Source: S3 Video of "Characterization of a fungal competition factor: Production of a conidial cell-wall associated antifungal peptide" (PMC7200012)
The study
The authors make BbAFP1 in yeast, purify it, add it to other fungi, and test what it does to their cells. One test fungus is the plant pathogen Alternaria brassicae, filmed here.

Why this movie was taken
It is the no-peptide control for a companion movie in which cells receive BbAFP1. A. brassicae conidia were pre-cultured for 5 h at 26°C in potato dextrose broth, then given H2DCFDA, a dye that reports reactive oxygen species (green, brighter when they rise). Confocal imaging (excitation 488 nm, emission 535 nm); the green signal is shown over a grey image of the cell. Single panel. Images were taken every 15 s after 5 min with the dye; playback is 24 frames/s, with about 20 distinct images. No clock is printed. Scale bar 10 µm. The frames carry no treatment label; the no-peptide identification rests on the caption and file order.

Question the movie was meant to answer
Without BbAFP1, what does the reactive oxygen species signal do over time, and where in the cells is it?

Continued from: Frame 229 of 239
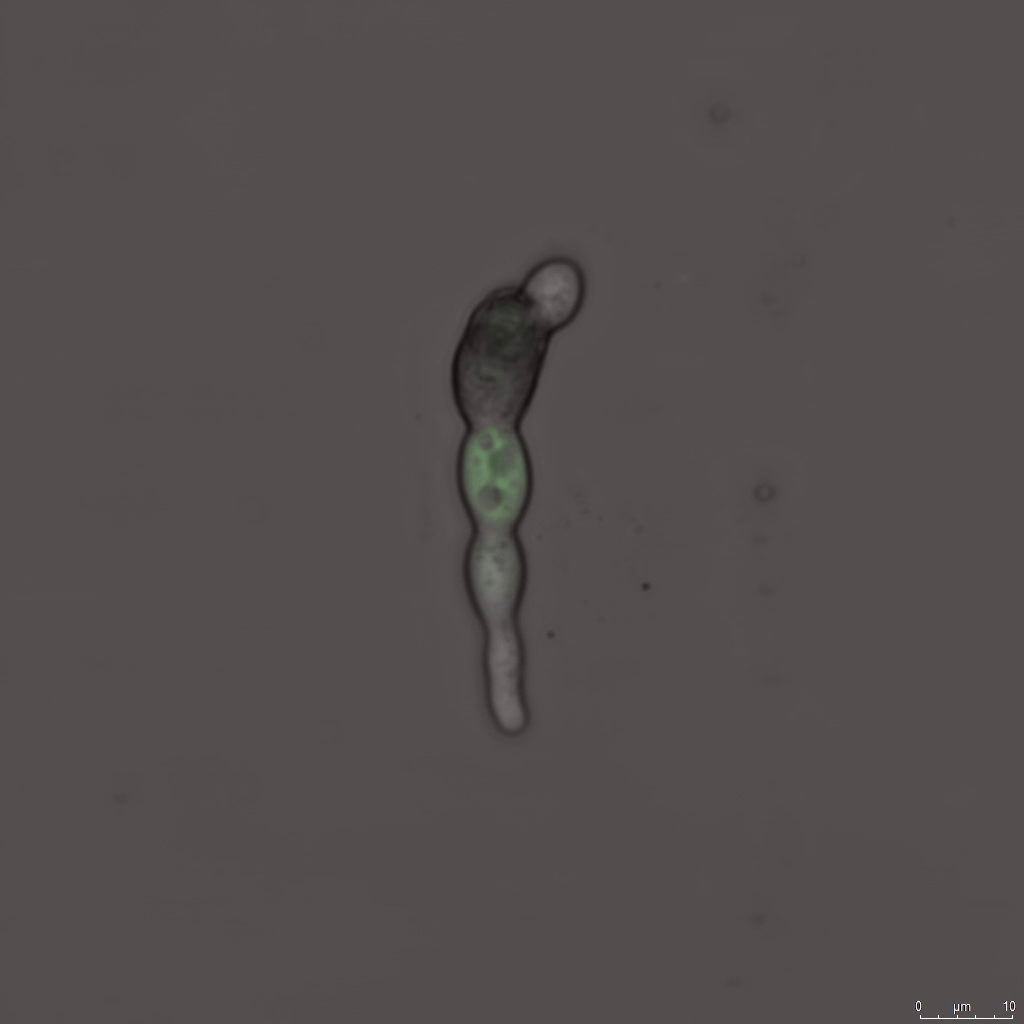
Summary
This germinating *A. brassicae* spore, with its chain of pale cells, behaves as separate compartments, each oxidising the dye on its own schedule. The pale cells may belong to the spore or be a swollen germ tube. Respiration is a likely peroxide source, opposed by antioxidant enzymes, though the movie identifies neither. Times assume 15 s per distinct image, starting after about 5 min in dye. At 0 s only the pale cell beside the narrow extension showed faint signal. It filled with oxidised dye by about 45 s and peaked near 60 s. Its pale neighbour, the middle cell, began to respond at 75-90 s, was clearly labelled by 120 s, overtook the first cell at about 180 s and was near a plateau by 255-285 s. Meanwhile the first cell dimmed to about a fifth of its peak, by bleaching, leakage, export or acidification, since antioxidants do not reverse dye oxidation. Its dark bodies first became prominent, then mostly faded. The pigmented cell gained only a trace from about 75 s, and the extension and bulge stayed essentially unlabelled. The outline stayed intact, and the tip advanced by less than about 0.1 µm.

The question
Without BbAFP1, the signal rises in one pale cell, then falls there while it rises in the next. It is cytoplasmic and uneven, largely excluded from round bodies, with no distinct signal at the wall. Frames 1 to 73 show the first rise and peak, 73 to 169 the handover, and 169 to 229 the first cell's further loss and the middle cell's plateau.

The movie answers this clearly for the dye signal in this spore, but only partly for reactive oxygen species. Dye loading, light-driven oxidation and bleaching are uncontrolled, and pigment may hide signal. In the BbAFP1 companion movie, compartments also light up one after another, but far more brightly, until the display clips. Asynchrony is therefore not specific to the peptide, whereas the size of the rise may be. One spore per condition and unknown matching of settings limit that comparison, and the companion's caption names FITC-labelled peptide, whose own fluorescence could add to the signal.

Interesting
1. Neighbouring cells respond far apart across a sharp boundary: they reach half their maximum at about 25 and 175 s. The middle cell keeps gaining after it is the brighter one, which argues against simple diffusion of oxidised dye from its neighbour. Plugged septal pores maintain such differences between neighbouring compartments in *Aspergillus* [PMC5519613], so plugging is plausible here. The delay is certain, its cause is not. Photobleach one cell to test dye exchange, and use a ratiometric peroxide sensor such as HyPer7 with a pH control.

2. The first cell loses its signal evenly while the middle cell gains under the same scans. Active dye export is possible, but bleaching, leakage or acidification could do it, so I have low confidence in export. Vary the scan interval, add an efflux inhibitor and a viability dye, and load an already fluorescent dye.

3. Both cells reorganise inside as the dye signal changes. In the middle cell, irregular dark patches give way between about 90 and 150 s to a sphere about 3 µm across. In the first cell, dark bodies become prominent until about 135-150 s and mostly fade by 255 s. Vacuoles may be swelling or fusing, as part of germination or in response to light or oxidative stress. Confidence is moderate that the interiors change, because the outlines and the pigmented cell stay steady, but low on the cause, and a slight focus drift could contribute. Take z-stacks with a vacuole membrane marker and a lipid dye, with and without 488 nm light.

